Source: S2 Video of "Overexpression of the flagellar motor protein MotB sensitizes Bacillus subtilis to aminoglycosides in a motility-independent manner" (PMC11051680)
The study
MotA and MotB form the proton-driven stator that powers flagellar rotation. The authors overexpress or delete motor genes in B. subtilis 168 trpC2, then test antibiotic susceptibility and motility.

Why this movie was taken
It is a representative recording from the single-cell motility assay, one of four strains filmed (empty vector, MotB overexpression, motB deletion, motB deletion plus MotB overexpression). This one is wild type overexpressing MotB from an IPTG-inducible construct. Overnight culture was mixed with fresh LB (1 mM IPTG) in a small chamber between coverslips; no antibiotic is mentioned for this assay. Left: bright field, 100x objective, no fluorescent marker. Right: cells detected by TrackMate and their trajectories on black; circles appear to mark detected cells, and the meaning of the line colours is not stated. Recorded at 5 frames per second for 20 s; the file has 599 frames but about 100 distinct ones. No clock is printed. Scale bar 10 µm.

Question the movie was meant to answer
How do individual cells of the MotB-overexpressing strain move in liquid, for comparison with the other strains?

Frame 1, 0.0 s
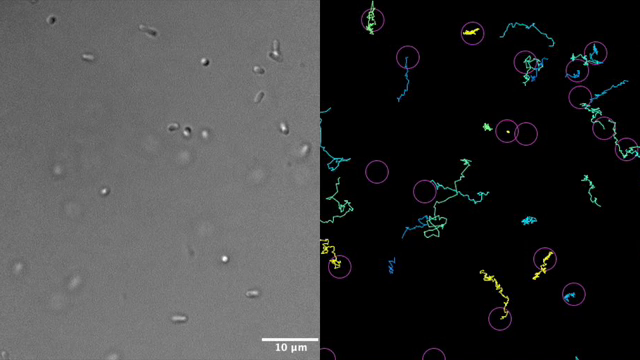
Each *Bacillus subtilis* cell is a rod that normally swims with many flagella spread over its body. At the base of each, MotA and MotB form stators anchored to the cell wall through MotB. Protons flowing through them drive the rotor, and the bundled filaments push the cell at roughly 20 µm/s or more in other work, with tumbles that reorient it. Here IPTG induces extra MotB without matching MotA. The surplus could leave motors unaffected, or upset stator assembly or proton flow; the recording asks which outcome shows in swimming.

The cells are dispersed singly or in occasional close pairs. Some lie flat as rods about 2–3 µm long, others look round, probably tilted or end-on, and blurred ones sit at other depths, so they are suspended in liquid rather than all lying on the glass.

One still cannot show motion, but the paths are already drawn, so they probably summarise the whole recording. Most are jagged and span only a few micrometres, some staying in tight knots, as expected if Brownian jostling dominates; a few run straighter for 5–10 µm, which could reflect weak propulsion or drift. No path resembles sustained fast swimming, although fast cells could escape linking at 5 frames per second or leave focus.

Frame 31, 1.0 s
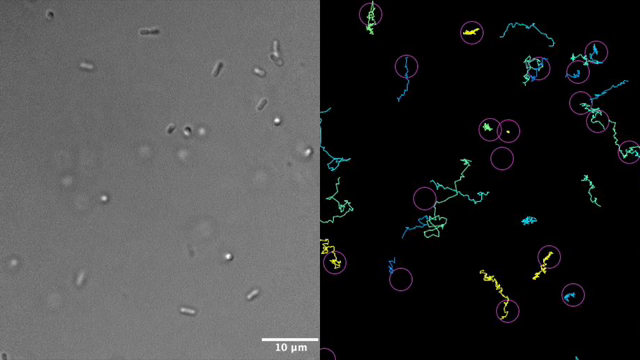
The cells rotate and jiggle much more than they travel, so motors that can propel a cell steadily are not evident. Over this second, cells that can be followed move from almost nothing to about 2–2.5 µm, whereas a swimmer at 20 µm/s would cross a quarter or more of the field. Neighbours move in different directions, which argues against flow and fits thermal jostling. One cell in the central group barely shifts and has a dot-like track, so it is probably stuck to the glass.

The most mobile cell, near the top, flips repeatedly between end-on and lying flat within fractions of a second while moving about 2.5 µm. That seems fast for rotational diffusion of a rod this size, so it may be residual, uncoordinated flagellar rotation; one second cannot settle it.

The paths stay fixed while the detection circles move along them, confirming that they summarise the recording. No fast swimmer appears in bright field either, making tracker losses a less likely explanation.

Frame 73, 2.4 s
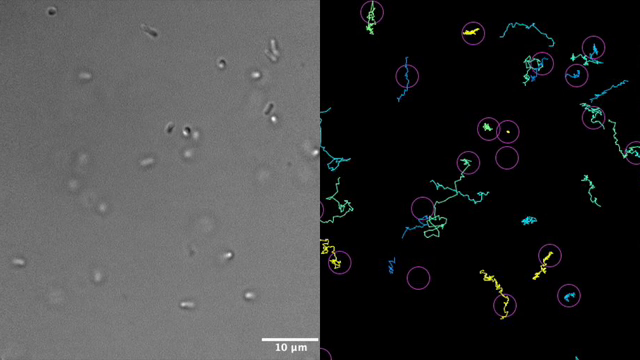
The suspended cells are still reorienting and drifting without any sustained swimming. Most move less than about 2 µm in 1.4 s, close to what diffusion alone should give a rod this size, and neighbours again go different ways. The farthest mover, a blurred cell in the lower part of the field, travels about 3 µm, still far below a normal run.

Rotation remains the livelier motion. The most mobile cell keeps switching between flat and end-on while shifting only about 1 µm, and a longer rod, probably two unseparated cells, holds its orientation and then swings tens of degrees within about 0.2 s. Weak or uncoordinated motor torque could explain this, but so could thermal tumbling plus changing contact with the glass.

Cells also move in depth: one rises from blur into focus near the centre and is then detected. Some detected, moving cells have no drawn path, so the paths are an incomplete summary. The stuck central cell stays put, so stage drift is small.

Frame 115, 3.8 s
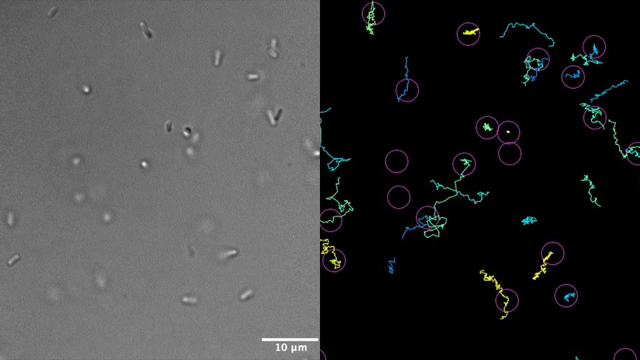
The suspended cells still turn faster than they travel, and none starts a swimming run. The best new evidence is a cell left of the stuck one: it alternates between a flat rod and a compact, end-on profile about every 0.25 s, yet ends only about 0.5 µm from where it began. Thermal rotation of a 2–3 µm rod should typically give a few tens of degrees in that time, so repeated large swings hint at residual flagellar torque that is not converted into thrust. Smaller tilts combined with focus changes could look similar.

The earlier "most mobile" cell stops flipping and lies flat from about 3.1 s, so its rapid reorientation is intermittent.

The largest shifts are about 2.5 µm in 1.4 s, still plausible for diffusion. Several cells on the left, some blurred, move roughly the same way, but others nearby do not. Weak local flow is therefore possible, although it does not carry the whole population.

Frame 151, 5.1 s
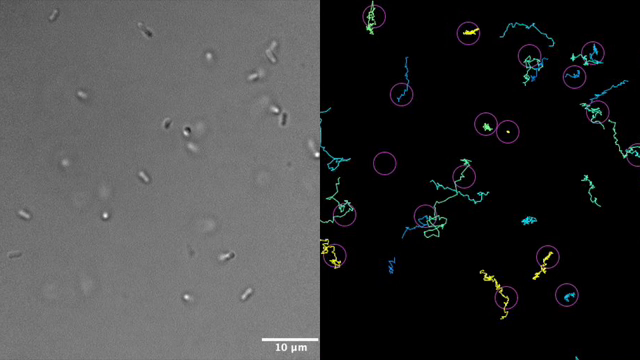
The suspended cells still tumble in place or wander, but translation may not be purely passive in every one. The cell below and left of the stuck one keeps reorienting while barely travelling until about 4.4 s, then shifts roughly 2 µm in 0.6 s onto a straighter part of its path. A cell at the left edge makes a similar move while going from upright through end-on to flat. At about 3 µm/s, these steps exceed a typical diffusive displacement but lie within its spread, so weak propulsion is only a possibility. Neither is a normal swimming run.

The lively cell near the top resumes flipping after lying flat, confirming that its rotation is intermittent. That fits sporadic motor torque, or thermal tumbling with passing contact with the glass.

Two close rods on the right separate, so they were not joined. One detection circle sits between them, so the path there cannot be assigned to a single cell.

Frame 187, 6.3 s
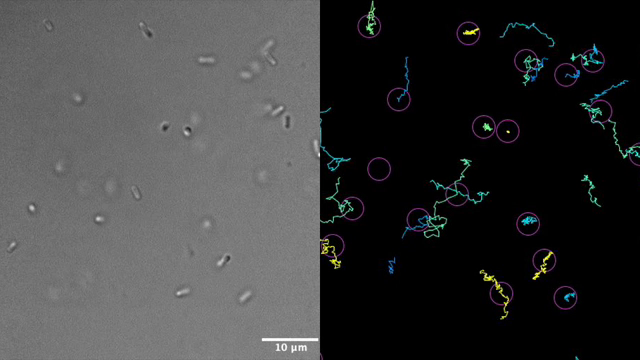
The suspended cells keep reorienting with little net travel, and still none swims steadily. The cell below and left of the stuck one is again the most active: it turns from flat to end-on while drifting about 2 µm in 1 s, then lies flat again with an apparent jump of roughly 1.5 µm in 0.2 s. That is larger than diffusion alone usually gives, so a brief push by its flagella is possible. But a rod tipping about one pole would shift its centre by up to half its length, so part of the jump is probably rotation.

The lively cell near the top alternates between end-on and flat, then stays flat from about 5.9 s, repeating its stop-and-start rotation. Sporadic torque or surface contact both remain possible.

Two blurred neighbours on the left move about 1 µm in opposite directions, which weakens the local-flow explanation. A cell in the lower centre-right comes nearer to focus and is detected with almost no sideways travel, so some motion is in depth and missing from the paths.

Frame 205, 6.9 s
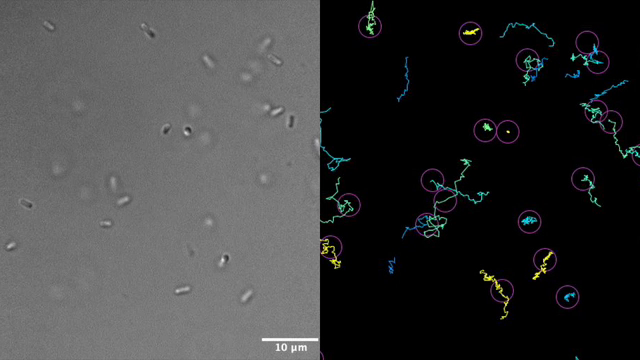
One suspended cell gives the best hint so far of weak propulsion, while the rest still turn more than they travel. The cell below and left of the stuck one covers about 2.5 µm in 0.6 s, in three similar steps in nearly the same direction, and its long axis swings to line up with its path. At roughly 4 µm/s, this is farther and straighter than diffusion usually carries a rod this size. A brief, weak flagellar push is plausible, but a rod also diffuses more easily along its axis, and one such run among many cells could be chance.

The lively cell near the top stays flat but swings about 45° in the plane within 0.2 s, with little travel. Motor torque or a thermal kick could do that.

A blurred neighbour of the moving cell comes into focus and is detected, while another cell on the left blurs out and its path ends, so movement in depth shortens some paths.

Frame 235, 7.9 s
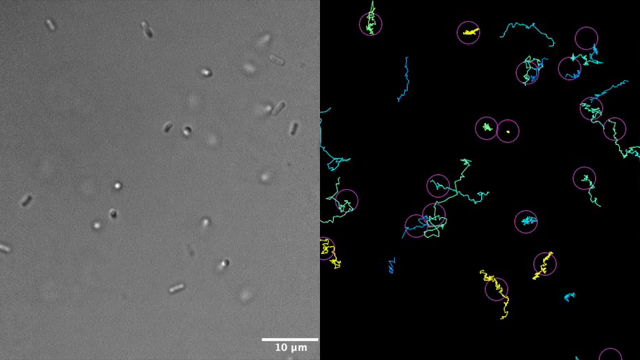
The cell below and left of the stuck one keeps wandering but shows no steady swimming. It covers about another 3 µm in 1 s, farther than diffusion usually takes a rod this size. However, it advances in uneven steps, bends its course and tips from flat to end-on, and tipping about one pole could account for part of the shift. Weak, intermittent flagellar thrust remains possible, but the even, axis-aligned steps noted before have not continued.

Two close neighbours also turn from flat to end-on. They move only about 1–2 µm in different directions, so a shared current is unlikely to carry all three, and each stays upright for a few tenths of a second. Thermal tumbling could do this without motor torque. The lively cell near the top is harder to explain that way: it stays flat until about 7.5 s, then appears end-on within 0.2 s. A left-hand cell instead swings through a large in-plane angle over the second with almost no travel.

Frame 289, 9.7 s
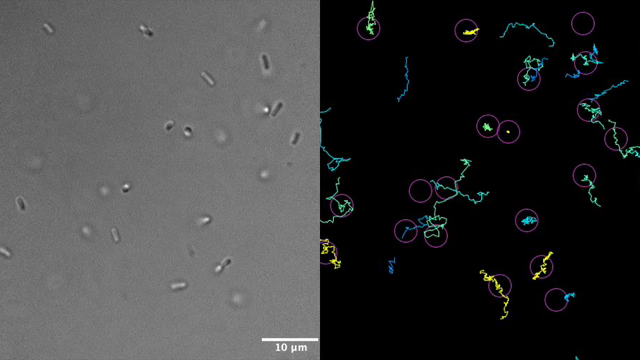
The suspended cells still wander and turn without swimming, and two now hold one orientation long enough to weaken the case for steady motor torque. The lively cell near the top stays end-on until about 9.1 s before lying flat, moving only about 1 µm overall. Another end-on cell, below and left of the stuck one, remains upright for nearly all of 1.8 s. Thermal rotation of a rod this size should take about a second or more to erase its orientation, so such persistence needs no active drive.

The wandering cell nearby is again the exception: it lies flat, tips end-on around 8.8 s and flattens again, ending about 4 µm away. Diffusion would typically give 1–2 µm, so weak, sporadic thrust remains possible, although its course bends and no run develops. At the left edge, a rod swings most of a quarter-turn in about 0.3 s, then settles. That could be a brief torque or a tilted rod's apparent swing.

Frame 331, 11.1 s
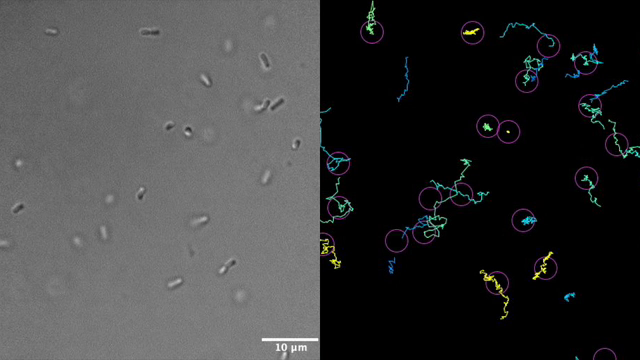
The suspended cells still diffuse and turn without swimming, and one weakens the case for reading larger displacements as propulsion. The formerly upright cell below and left of the stuck one has begun to tilt over and does so gradually: its two poles show opposite contrast, so they probably lie at different depths, and its apparent length grows from about 2.1 to 2.7 µm over the interval. Meanwhile it drifts sideways about 2.8 µm in small steps, mostly across its visible axis, whereas flagellar thrust should push mainly along the rod. This drift is therefore more likely thermal or local flow. A blurred neighbour drifts the same general way, but the wandering cell and another blurred cell move oppositely, so any current is very local.

The wandering cell stays tilted or flat throughout, swings in the plane to about 40° by 10.2 s and back toward upright, and ends only about 2 µm away; no run develops. The lively cell near the top stays flat and turns modestly. On the right, an end-on cell beside another rod drops flat within about 0.2 s, whereas a cell below it tilts gradually over about 0.5 s. The fast change could be motor torque, or loss of contact with its neighbour.

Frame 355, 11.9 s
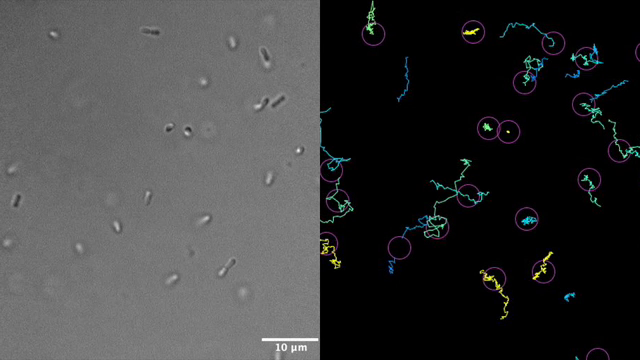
The suspended cells still turn and drift without swimming, and the wandering cell's latest move weakens the case for its own propulsion. It travels about 2.5 µm in 0.8 s in fairly even steps, but mostly across its long axis, whereas a flagellar bundle should push mainly along it. Its formerly upright neighbour, still tipping flat, shifts about 1.2 µm in roughly the same direction. Thermal motion or very local flow therefore fits better than thrust; cells farther left move differently.

Tipping is mostly gradual here. The lively cell near the top shortens from about 2.7 to 2.0 µm as it leans toward end-on and loses focus over the whole interval, and a rod at the top left tilts over a similar time, as thermal rotation should produce. A left-edge rod is quicker: it turns to a new in-plane angle through a compact, tilted profile by 11.5 s, then holds it. By contrast, the long, waisted rod low in the centre, probably two unseparated cells, barely turns. Rotational drag rises steeply with length, so this contrast suits thermal tumbling, though brief motor torque in the shorter cells remains possible.

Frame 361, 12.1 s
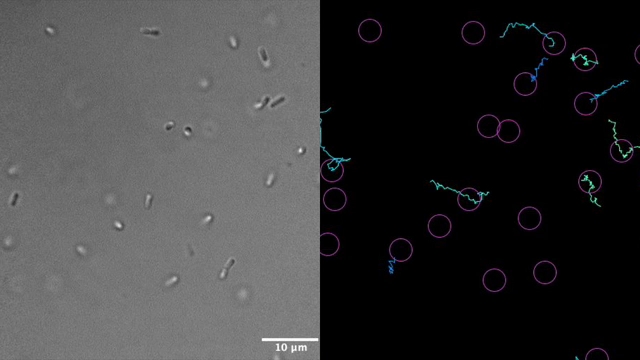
The suspended cells have not changed behaviour in this 0.2 s: they still jiggle and turn without swimming. Most shift by no more than about 0.5 µm, and a rod at the top left moves nearly 1 µm, still plausible for thermal motion. A rod below and left of the stuck cell now looks more end-on after moving only about 0.3 µm, so its change is mainly rotation. The long, waisted rod low in the centre again keeps its orientation.

Many drawn paths are missing at this one time point, but their cells remain visible and detected, so they have not left, stopped or died. Because the bright-field movement continues unchanged, the loss lies in the track drawing and says nothing about motility.

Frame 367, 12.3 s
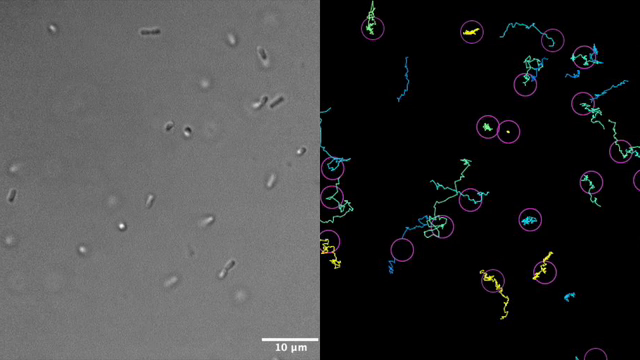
The suspended cells keep jiggling and turning without swimming. Over this 0.2 s those that can be followed shift by no more than about 0.7 µm, which thermal motion can explain. The wandering cell goes from tilted to compact and end-on while its centre moves only about 0.5 µm, so this is again mostly rotation. The long, waisted rod low in the centre still holds its orientation.

All the paths are drawn again. Together they show very uneven mobility: the stuck cell leaves a dot, its neighbour a knot about 1 µm across, probably held near the glass, and the waisted rod a jagged path of about 6 µm. The wanderer, followed as one cell, had gone about 14 µm net between 2.0 and 11.4 s, whereas diffusion at about 0.25 µm²/s would typically give about 3 µm. Its travel is therefore too persistent for diffusion alone, so local flow or weak propulsion probably contributes. At about 1.5 µm/s on average, with loops and bends, it still differs from sustained runs.

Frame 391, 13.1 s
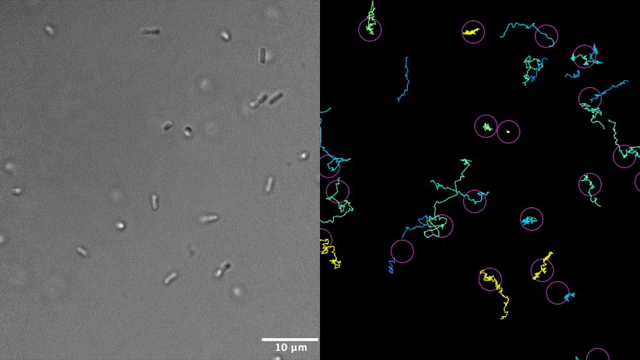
The suspended cells still turn and wander without swimming. The liveliest, a rod at the left edge, moves about 1.2 µm outward by 12.7 s while becoming compact, then returns and overshoots by about 2 µm in the next 0.4 s. That return is large for diffusion, so tipping about one pole or a brief flagellar push may add to it. The reversal rules out a steady current or run carrying it, and two blurred neighbours drift the opposite way over the full interval.

The wanderer stays end-on throughout and shifts only about 0.4 µm, so its mobility is intermittent. A neighbour to its lower left tips from compact to flat by about 12.7 s and then stays flat, with almost no net travel, which fits thermal tumbling or weak torque without thrust.

On the right, the detection circle moves from one rod of the close pair to the space between them, although both rods barely move. Part of the track there is therefore a detection switch, not motility.

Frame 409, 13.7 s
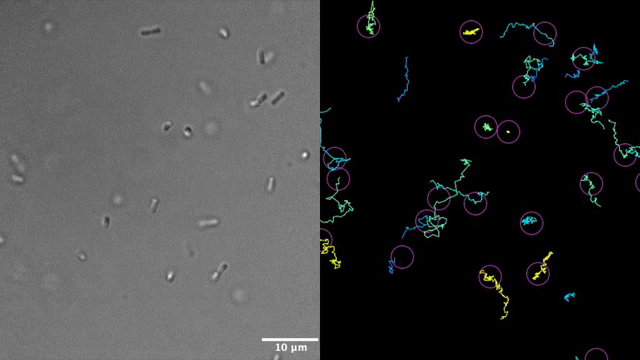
One suspended cell now gives the strongest hint yet of propulsion, though only as a single burst. The wanderer stays end-on until 13.3 s, then within 0.2 s appears about 2.3 µm to one side as a tilted, compact rod with reversed contrast, suggesting it also moved in depth. Diffusion should carry a rod this size only about 0.5 µm in that time, and tipping about one pole could add perhaps 1–1.5 µm. A brief flagellar push is therefore plausible, but the next 0.2 s takes it only about 1 µm in a different direction, so no run follows. Its still neighbours rule out a broad current.

The others mainly rotate: two rods below it go from flat to nearly end-on within about 0.2 s with under 1 µm of travel, and a longer rod nearby rocks through roughly 30° in place and swings back. Reversing rocking suits thermal motion better than steady torque. At the left edge, the lively rod shifts about 2 µm while its neighbour turns flatter and comes into better focus.

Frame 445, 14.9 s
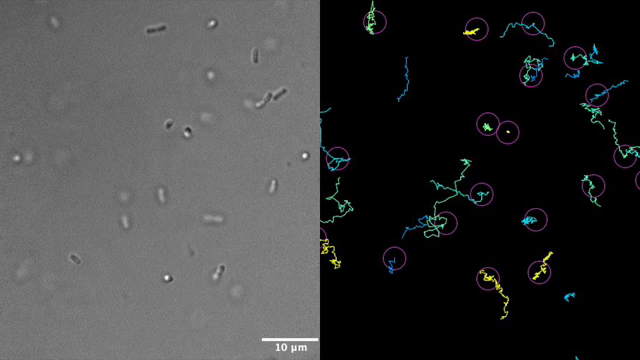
The suspended cells still turn and wander without swimming, and the wanderer makes another burst that no run follows. It moves about 2 µm in the first 0.2 s while going from compact to a flatter rod, then creeps less than 2 µm over the next second, holding nearly the same orientation. The burst is large for diffusion, but it runs mostly across the rod's final axis, so tipping plus movement in depth fits at least as well as flagellar thrust. Two neighbours also shift roughly the same way, by about 1–2.5 µm, while a cell farther to the lower left moves oppositely, so a very local current may contribute.

Depth matters elsewhere too: that lower-left cell blurs, loses detection and returns as a flat rod. At the left edge, two cells trade focus, and around 14.7 s the detection jumps about 2.5 µm from one to the other, although neither moves that far. Apparent jumps there should therefore not be read as bursts of motility.

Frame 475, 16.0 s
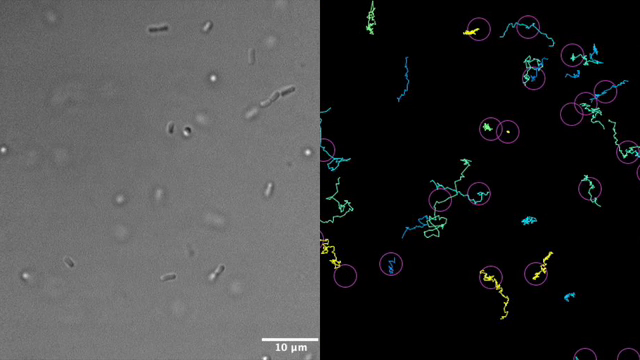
The suspended cells still drift and turn without swimming, and much of the change is movement in depth. The wanderer moves about 2 µm while blurring and loses detection by 15.6 s, whereas a blurred neighbour sharpens and is detected close to the path network the wanderer left. This swap does not explain the wanderer's long earlier travel, because it could be followed as a single cell along that path before it blurred; weak propulsion or local flow both remain possible for it.

The left-edge cell travels farthest, about 3 µm outward at a fairly even pace, turning from end-on to flat and back. Weak thrust is possible, but its continued drift while end-on suggests thermal motion or local flow.

On the right, the close pair slides about 1.2 µm along its shared axis, mostly after 15.6 s, perhaps held together loosely, while a third rod moves the opposite way as it comes into focus. A broad current is therefore unlikely. A lower rod falls from end-on to flat by 15.3 s and stays flat, so its rotation is not sustained motor-driven tumbling.

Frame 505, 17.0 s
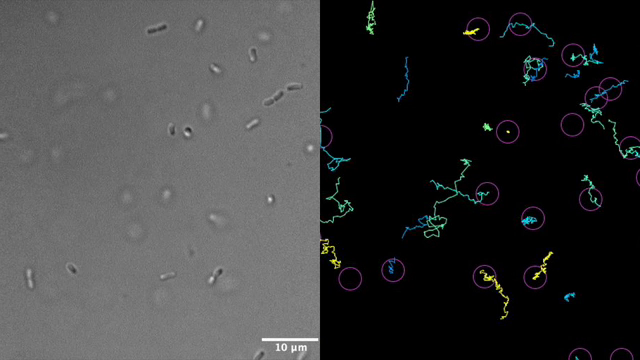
The suspended cells still tip and drift without swimming, and some of their travel now looks shared. Three blurred cells in the wanderer's area, left of centre, move the same way at a gradual pace, by about 1.3–2.5 µm. Independent thrust would rarely match in direction, so very local flow is likelier, though chance remains possible. The focused rods lower in the centre barely move, so the current does not carry the population.

Tipping differs among single rods. The lively cell near the top stays end-on until 16.3 s, lies flat by 16.6 s, then swings about 50° in plane in the last 0.2 s. That swing could be brief motor torque or a tilted rod's apparent turn. The lower-left cell flattens gradually, while a right-hand rod goes from flat to compact by about 16.6 s and stays so; both suit thermal tumbling.

The right-hand pair bends where its rods meet, so any link between them is flexible. The stuck cell's neighbour loses detection although it stays visible and nearly still, so that loss is not movement.

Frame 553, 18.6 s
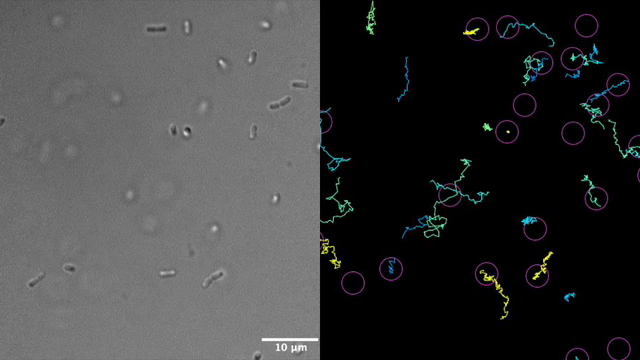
The suspended cells still turn and drift without swimming, but one lower-left rod gives the best sign so far of one-way rotation. It swings about 115–120° in the plane without visibly reversing, roughly 80° of it by 17.8 s and the rest in steady steps of about 10–15° per 0.2 s, while its centre shifts only about 1 µm. That is more than a rod about 3–4 µm long should usually turn thermally, so motor torque without thrust is possible. However, its fastest step, about 35° in 0.2 s, comes as it looks foreshortened midway, and tilting out of plane exaggerates apparent swings.

Other cells fit passive motion: a rod near the top drifts about 2 µm mostly across its long axis, and the waisted rod low in the centre barely turns. The right-hand pair parts by 18.6 s, making a firm link unlikely.

Left of centre, detection passes from a fading cell to a sharpening neighbour about 7 µm away, so that gap is no swimming burst.

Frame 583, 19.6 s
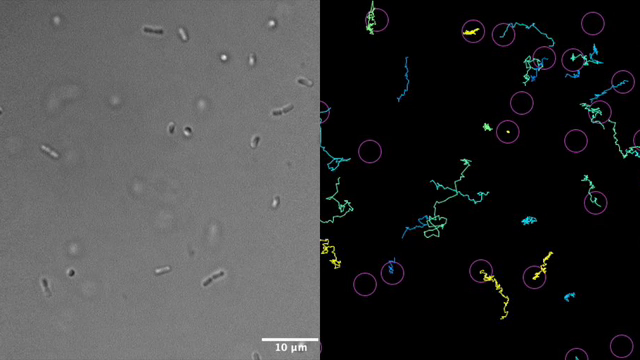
The suspended cells still turn and drift without a swimming run. The lower-left rod again gives the best sign of one-way rotation, turning about 60–70° in small, similar steps while its centre moves under 2 µm. That is about twice the typical thermal swing for its length, so weak torque is possible; tethered cells with working motors spin several times per second in other work.

Other cells look passive. A right-hand rod tilts by about 19.1 s and swings back, while the small cell beside the lower-left rod tips end-on by 18.9 s and stays there. Near the top, a cell goes end-on, flat and end-on again, the last change within 0.2 s. Another on the left rises into focus almost vertically as two near the centre blur and lose detection.

Sustained propulsion is therefore not evident, but blaming MotB needs the empty-vector film: recently diluted overnight cells, or strain 168's *swrA* defect, which limits flagella, could also reduce swimming.

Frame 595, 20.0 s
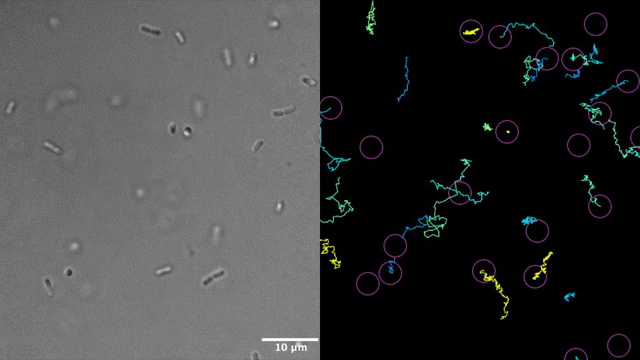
The suspended cells end the recording as they began, turning and drifting without a swimming run. The lower-left rod, earlier the best candidate for one-way rotation, swings nearly upright by 19.8 s and then tilts back, shifting only about 0.5 µm. This reversal weakens the case for steady motor torque, although it does not rule out weak earlier torque.

The lively cell near the top falls from end-on to flat over 0.4 s through an intermediate tilt, as thermal tumbling could produce. Most focused cells shift about 1 µm or less, in different directions. The left-edge cell comes inward about 1.5–2 µm, but it was cut off by the edge at first, so its true displacement is uncertain. Several detections start or stop as cells change focus while barely moving sideways.

Over 20 s, steps up to about 1 s match diffusion, at about 0.25–0.3 µm²/s. Over several seconds some cells keep their direction more than diffusion allows: about a third of those followed for at least 5 s move over 4.5 µm within 5 s, where diffusion typically gives about 2 µm. Weak, intermittent propulsion or local flow could do this. Surplus MotB could impair stator function, but only the companion strains can separate that from generally poor swimming in this culture.

